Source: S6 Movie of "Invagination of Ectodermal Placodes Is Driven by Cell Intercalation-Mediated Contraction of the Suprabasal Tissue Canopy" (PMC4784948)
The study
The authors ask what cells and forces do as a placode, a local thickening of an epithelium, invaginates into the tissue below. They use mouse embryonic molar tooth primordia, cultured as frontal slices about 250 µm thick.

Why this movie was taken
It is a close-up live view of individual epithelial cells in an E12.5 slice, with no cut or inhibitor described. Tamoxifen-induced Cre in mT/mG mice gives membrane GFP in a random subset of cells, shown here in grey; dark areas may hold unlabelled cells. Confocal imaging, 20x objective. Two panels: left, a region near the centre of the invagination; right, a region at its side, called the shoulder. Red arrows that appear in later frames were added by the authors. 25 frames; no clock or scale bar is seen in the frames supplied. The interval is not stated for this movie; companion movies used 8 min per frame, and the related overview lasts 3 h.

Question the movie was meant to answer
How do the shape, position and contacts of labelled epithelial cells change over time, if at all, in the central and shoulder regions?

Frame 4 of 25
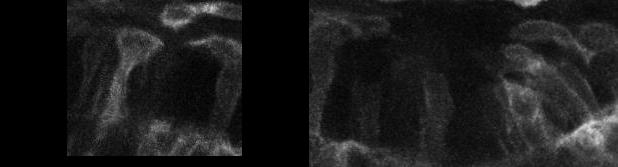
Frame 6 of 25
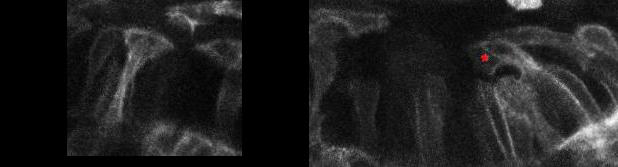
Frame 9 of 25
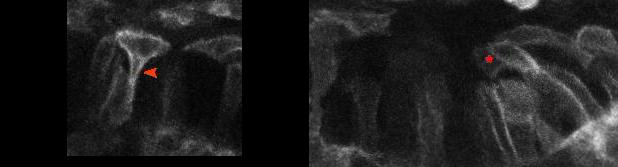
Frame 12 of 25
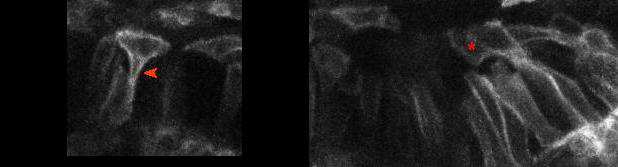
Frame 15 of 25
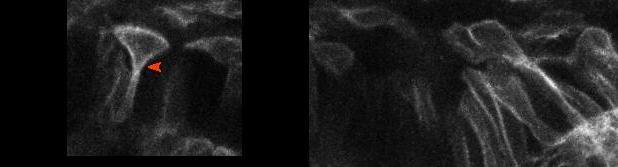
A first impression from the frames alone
A wedge-shaped head narrows at its neck and ends as a separate-looking suprabasal oval without rounding up. Frames: broad wedge (4-16), near-point neck (17-19), closed oval over a column (20-25), with no spherical stage. Knowledge: molar stratification is reported to need cell division. Inference: this may be division-independent departure from the basal layer, or a suprabasal cell that sat on a column from the start; the box-like early head and the two facing membranes at the end favour the stacked reading in part.

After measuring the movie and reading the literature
One tooth cell seems to leave the base
In one slice of embryonic tooth bud, one labelled cell keeps a wide top while its tail thins away, ending as an oval above the basal layer without visible rounding up; the paper already shows this cell as leaving that layer, and full separation is not proven.

Three tests this claim needs cannot be run: counting nuclei in head and column, following basement-membrane contact in a full volume, and blocking division. What follows concerns one cell in one slice.

The shape change itself is seen. A bright tail reaches the base in frames 1-8, tapers to a funnel in 9 and 13, comes to a point in 17, and an elongated oval is left from 20. The head does not round up: its fitted shape goes from about 44x39 to 59x32 pixels. The left panel contains held copies, so only 15 of 25 images are distinct and the point-neck stage is a single one.

The column is best read as a neighbour. The early shaft is brighter than the head (1.15-1.40 in frames 1-7); the later column is about half as bright (0.49-0.64), and a pale membrane already lies beside the tail in frames 8-9. This is inference from brightness and shape.

S4 and S5 contain the same cell, so they add depth and time but no replication. In S5 top, neck signal relative to the head falls from 0.60-0.69 to 0.35. It never becomes a dark gap, and it partly recovers to 0.42-0.54 afterwards. In the adjacent section the ratio falls from 0.61 to 0.40, but it had been 0.51 shortly before, so that section does not confirm detachment; thin labelled lines still join head region and base. A residual link, or a tail that left the plane, remains possible. An apparent 16-minute lead of one section over the other turned out to be a clock-label error from held frames and not drift: brightness steps match at that lag (r=0.99, n=7).

No mitotic figure is seen during the movie or the roughly 40 minutes before it. An earlier division is not excluded, so division-independence is untested. After S6 ends, the head and nearby upper cells look ragged or vesiculated, a visual impression that texture measurement barely supports.

The paper already reports this cell as a central delaminating cell with a retracting basal contact (Fig 2J-M). Incisor live imaging reports direct delamination, and molar inhibitor work argues that delamination alone is not sufficient for stratification. Delamination is the best reading (about 0.6), but it is known. A side point, also inferred: the Fig 2J-M clock seems to count held frames, giving 112 minutes where four image steps suggest about 32.

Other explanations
1) Head and column were two stacked cells from the start (about 0.2). For: box-like early head with a bright lower edge (f1-3), facing membranes at the end. Against: head and bright tail are continuous at f4-13, and the bright tail is then lost while the pale column stays.
2) The tail leaves the optical section while still attached (about 0.15). For: labelled lines to the base persist in the adjacent section, signal never reaches zero, and adjacent-section loss is not distinctive. Against: the closed oval and loss are clear in one section. A 16-min lag between S5 sections at first looked like global focal drift, but brightness steps match at that lag (r=0.99, n=7, permutation p=0.0002 before allowing for about 7 lags tried; 0.95 without the largest step). That makes it a clock-label error; it does not exclude local tilt or slow drift.
3) Extrusion of a dying cell or late slice deterioration (about 0.15 as a contributor, not exclusive). After S6 ends (S5 k24-25) the head looks like a vesicle cluster and nearby upper cells look ragged. No death marker; texture 0.21-0.25 at k19-22 and 0.26-0.28 at k23-25 is too small a change to prove it.
4) Still-attached apical daughter of an earlier vertical division (about 0.3; compatible with delamination). Untested.
5) Division during the movie: below 0.05; no rounding.

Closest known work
Nearest besides the source: PMC11192418 (opened by passages). Live incisor imaging: basal cells 'could directly delaminate into the suprabasal layer', with retraction from the basement membrane (its S4 Movie). Same behaviour; different tooth type. What is left as new is only a possible molar example without an observed division, and the source already shows that cell.
PMC4784948 (source; read in large part): same cell and same reading.
PMC4760321 (opened by passages): molar placode stratification from E11.5 fails without proliferation, so simple delamination is not sufficient; extrusion after division is not ruled out. One cell does not contradict it.
PMC7217937 (opened by passages): vertical division liberates suprabasal daughters still linked to basal sisters; supports rival 4.
PMC8163813 (opened by passages): delamination in embryonic epidermis.
PMC5849617, PMC13120672, PMC8126415: search listings only, not opened.

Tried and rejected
Global focal drift from the 16-min lag: rejected as main cause. The overall lag-0 brightness correlation was 0.89 and reflects the early part; only the late part is shifted; the last late pair fits a 16- or 24-min label offset equally (r=0.99 both).
My earlier claim that both sections clearly lose the neck together: withdrawn. Head-tracked measurement gave no distinctive fall in the adjacent section and no dark gap in either.
Head texture as a measure of vesiculation: too weak. A first close-up was cropped wrongly and discarded. Two of four control regions in a check were too dim to inform.

